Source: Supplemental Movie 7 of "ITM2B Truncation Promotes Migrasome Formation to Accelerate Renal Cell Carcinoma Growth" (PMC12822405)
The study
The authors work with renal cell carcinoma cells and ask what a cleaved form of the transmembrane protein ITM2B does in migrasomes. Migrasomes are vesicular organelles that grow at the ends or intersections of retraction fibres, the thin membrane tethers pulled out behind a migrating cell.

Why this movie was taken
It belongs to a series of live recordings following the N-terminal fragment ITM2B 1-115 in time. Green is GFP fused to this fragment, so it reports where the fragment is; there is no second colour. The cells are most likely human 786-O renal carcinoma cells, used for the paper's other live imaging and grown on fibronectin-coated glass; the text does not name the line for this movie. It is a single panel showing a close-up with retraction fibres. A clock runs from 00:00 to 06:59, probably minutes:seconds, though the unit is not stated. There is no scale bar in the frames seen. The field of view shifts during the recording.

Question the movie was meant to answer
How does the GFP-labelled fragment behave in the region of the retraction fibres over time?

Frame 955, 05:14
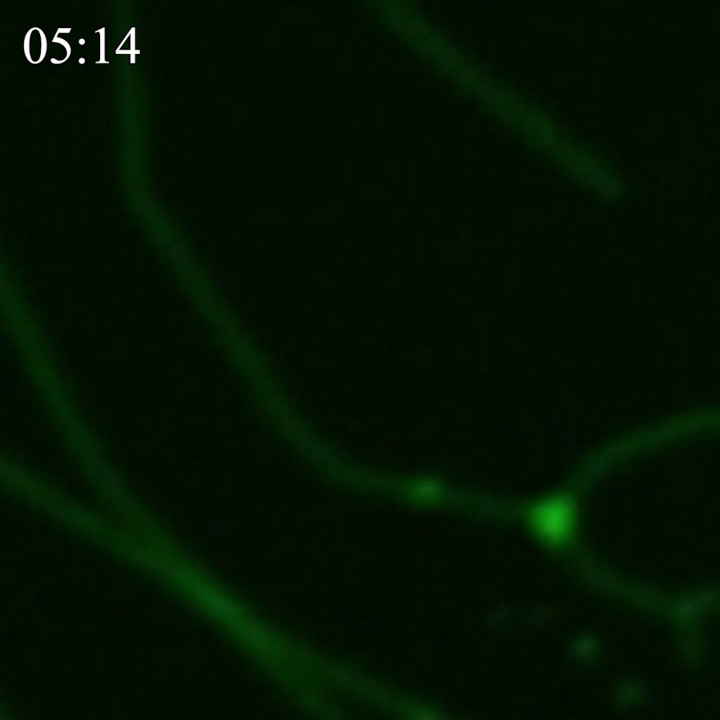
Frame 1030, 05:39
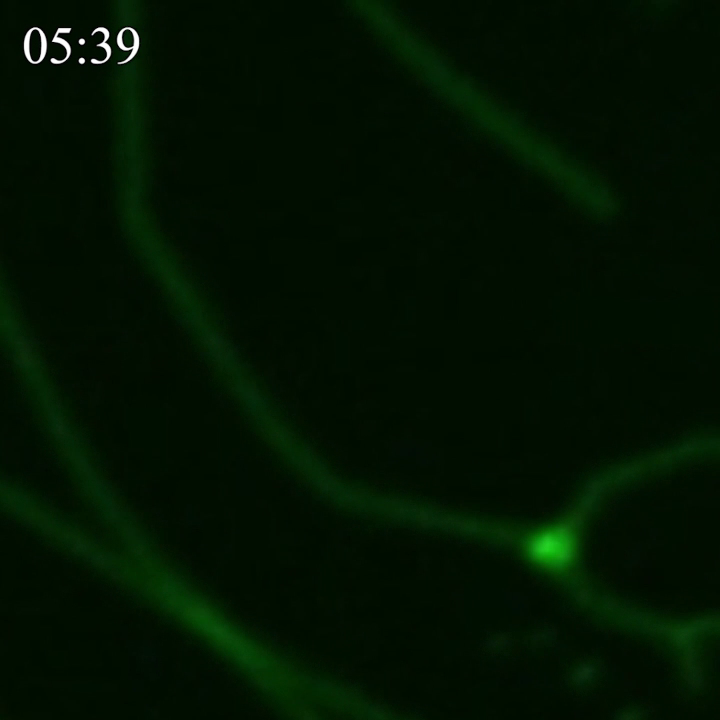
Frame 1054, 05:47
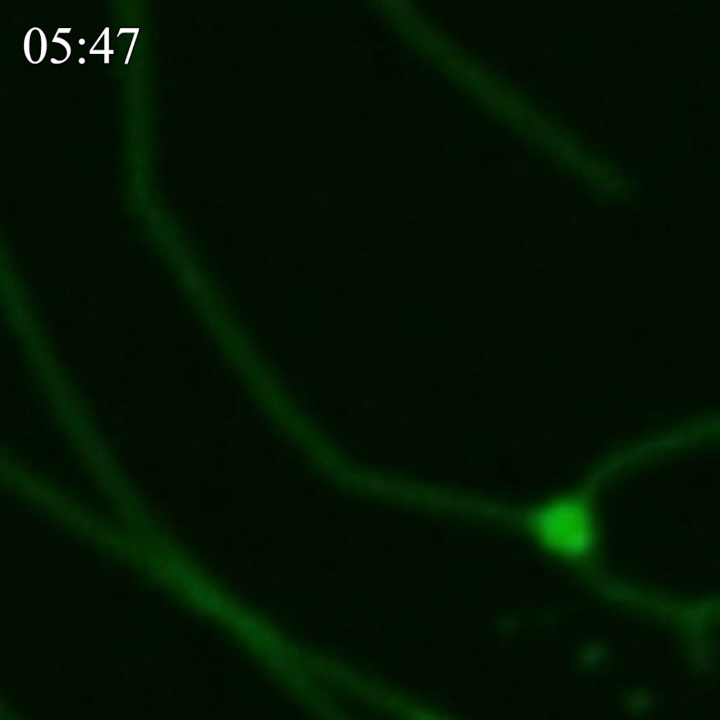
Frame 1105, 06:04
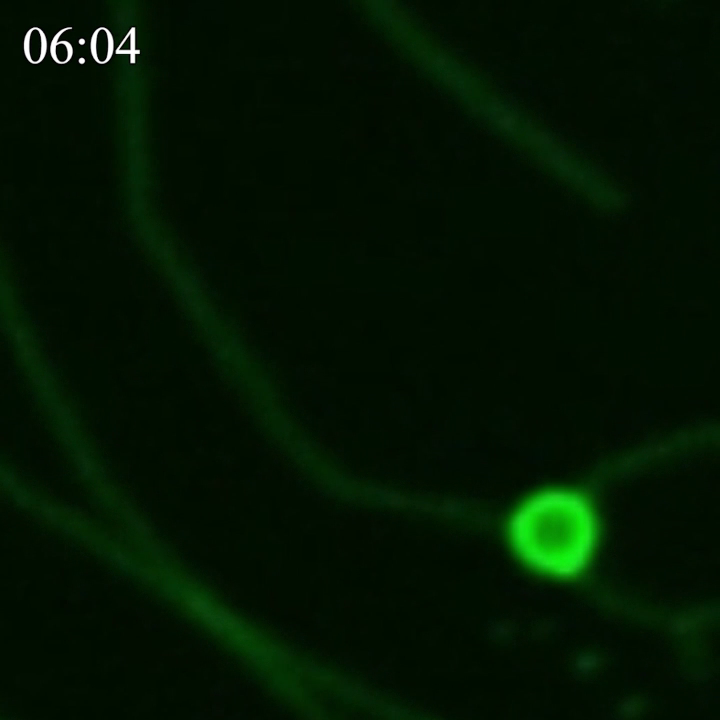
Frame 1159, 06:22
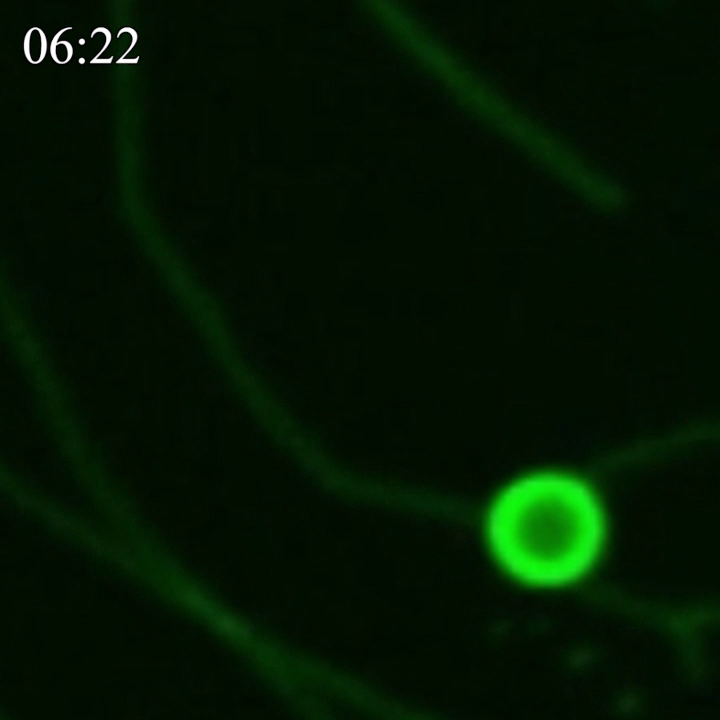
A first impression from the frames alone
The fork inflates and relaxes several times before one swelling commits to steady growth. Frames and notes: a bright angular body sits on the fork for about 2 clock seconds (05:14). The fork then swells and shrinks at 05:31-05:39, again at 05:39-05:47, and is down to a small spot by 05:53. From 05:54 it inflates without relapse into a round, rim-labelled vesicle that plateaus near 06:46. The aborted bodies are mostly angular, with corners toward the fibres, while the committed body becomes spherical. Established: tension can inflate tube junctions reversibly, and early migrasome swellings that fail to recruit tetraspanin 4 can shrink back. Inference: the junction may be bistable, with a critical size or stabilising step (tetraspanin, cholesterol or the fragment itself) between a reversible bulge and a stable vesicle. The failed attempts and the success occur at one junction, so geometry alone does not decide the outcome.

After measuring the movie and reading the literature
Membrane fork swells, collapses, then forms a migrasome
At one fork of the thin membrane threads left behind by a cancer cell, a bulge grew to almost two micrometres, deflated nearly completely over about eleven minutes, and then re-inflated in the same place into a lasting vesicle (a migrasome).

What cannot be tested comes first. This movie has one colour, no tension probe and no z-stack, so the cause of the cycles and the stabilising step are untested. The one available two-colour comparison, TSPAN4 in Movie 9, did not separate bulges that relax from bulges that persist.

What is seen is clear, at one fork. A body about 0.9 µm wide sits there for two frames (955-958). A GFP punctum from the stem then docks (979). The fork swells to 1.5 µm, deflates partly to 1.1 µm, swells to 1.8 µm, and shrinks over about 11 minutes to a small spot. It then inflates to 3.8 µm and stays. The clock is hours:minutes, since Fig. S4A labels this event in minutes.

The first reader's account needs three changes. The middle dip is partial. The first body may be a passing one, since a bright mobile body was on the stem about 25 minutes before. Roundness does not mark success, because the third failed swelling was nearly round.

Focus changes may add some intensity variation, as puncta and a separate fibre covaried moderately with the bulge, but fibres stay visible and cannot mimic this growth and collapse. The two larger failed swellings rise and fall gradually in place, which argues against vesicles coming and going.

Evidence for a shared driver is mixed. A neighbouring fork flares at 2 of 4 rises and not at the other two. In Movie 9, 6 of 8 hand-picked sites began rising between 58 and 74 minutes; three relaxed and three persisted. In Movie 6 one fork swelled slightly, faded and then committed, judged by eye; no persisting site in Movie 9 showed a clear full abort. GFP per area was alike in the larger failures and early success, but differed in the brief first body and late. A critical size is permitted by one commitment, no more.

The paper describes the punctum reaching the fork and swelling; by my alignment Fig. S4A skips the collapse, between 127 and 164 minutes. The kind of behaviour is published: swellings that shrink back and TSPAN4 stabilisation (PMC9950420), transient bulges at three-way junctions (PMC11900186), and a review saying that pre-migrasomes shrink back unless stabilised (PMC7617726). What is left is a modest new case: failure and success at the same fork, about 15 minutes apart, without an imposed shock. The next test is the same recording with a membrane dye, TSPAN4 and a tension probe, over many forks.

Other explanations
1. Separate vesicles arriving and leaving. Against for the two larger failed swellings: size changes over many successive one-minute frames in place and nothing is seen leaving; 0.1, since a vesicle dye was not used. For 955-958: a mobile body of 54 px moved on the stem at 865-880, about 25 min earlier; a visiting body is about as likely as inflation, 0.5.
2. Focus or z motion. Against: fibres and puncta remain visible, the body shrinks in width. Partly for: puncta brightness varied (0.87 to 1.29 of baseline) and correlated with the bulge signal, Spearman 0.45, p 0.007, as did a separate fibre, 0.59, p 0.0002 (979-1078). So focus or display changes may add some tens of per cent, but not a 0-to-66 px cycle. 0.05 as main cause.
3. Membrane or GFP shuttling between arms and bulge. Stem signal 1.3 and right arm 1.3 of baseline at collapse, unconnected fibre 1.17; the stem shows no anticorrelation with the bulge (0.23, p 0.15); right upper arm does weakly (-0.34, p 0.03) over 979-1102 but not over 979-1078. Undecided.
4. Arriving ITM2B-rich material feeds swelling (the paper's view). Compatible with docking at 979 and swelling from 1006; does not explain the collapse. Contributor, 0.3.
5. Intrinsic bistability with a critical size. Permitted, not tested, 0.1.

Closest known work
Nearest: PMC9950420 (opened). NRK and MGC803 cells; Fig. 1e marks swellings that form and shrink back and others that grow, the stable ones gaining TSPAN4; TSPAN4 loss increases dissipation. Same: reversible pre-migrasome, later stabilisation. Differs: failing and persisting swellings are treated as two populations; repeated attempts at one site not described in the parts read (its movies and supplements not seen).
PMC11900186 (opened in passages): hypotonic bulges, over 80% on three-way junctions, vanish after 3-5 min. Same: reversible junction bulge. Differs: imposed shock, no later commitment.
PMC7617726 (opened in passages): review stating that pre-migrasomes continuously change shape or shrink back unless stabilised. Covers most of the finding.
PMC10397319 (abstract only): PI(4,5)P2 and Rab35 recruitment; a different question.
Left as new: failure and success recorded at the same fork minutes apart (one measured fork, one by eye), without an imposed shock.

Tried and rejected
Fibre depletion as a membrane budget: not supported (stem 0.23, p 0.15; unconnected fibre rose too). TSPAN4 as discriminator in Movie 9: red/green relative to fibres 0.71-0.75 at 84-92 min in relaxing A, G, H and 0.66-0.83 in persisting E, F, top, so no separation; display-scaled video, inconclusive. Roundness as marker of commitment: rejected. Critical size: untestable with one commitment. Neighbour flare as a constant companion of inflation: rejected, 2 of 4 rises. Frame 1273: splice, ignored.

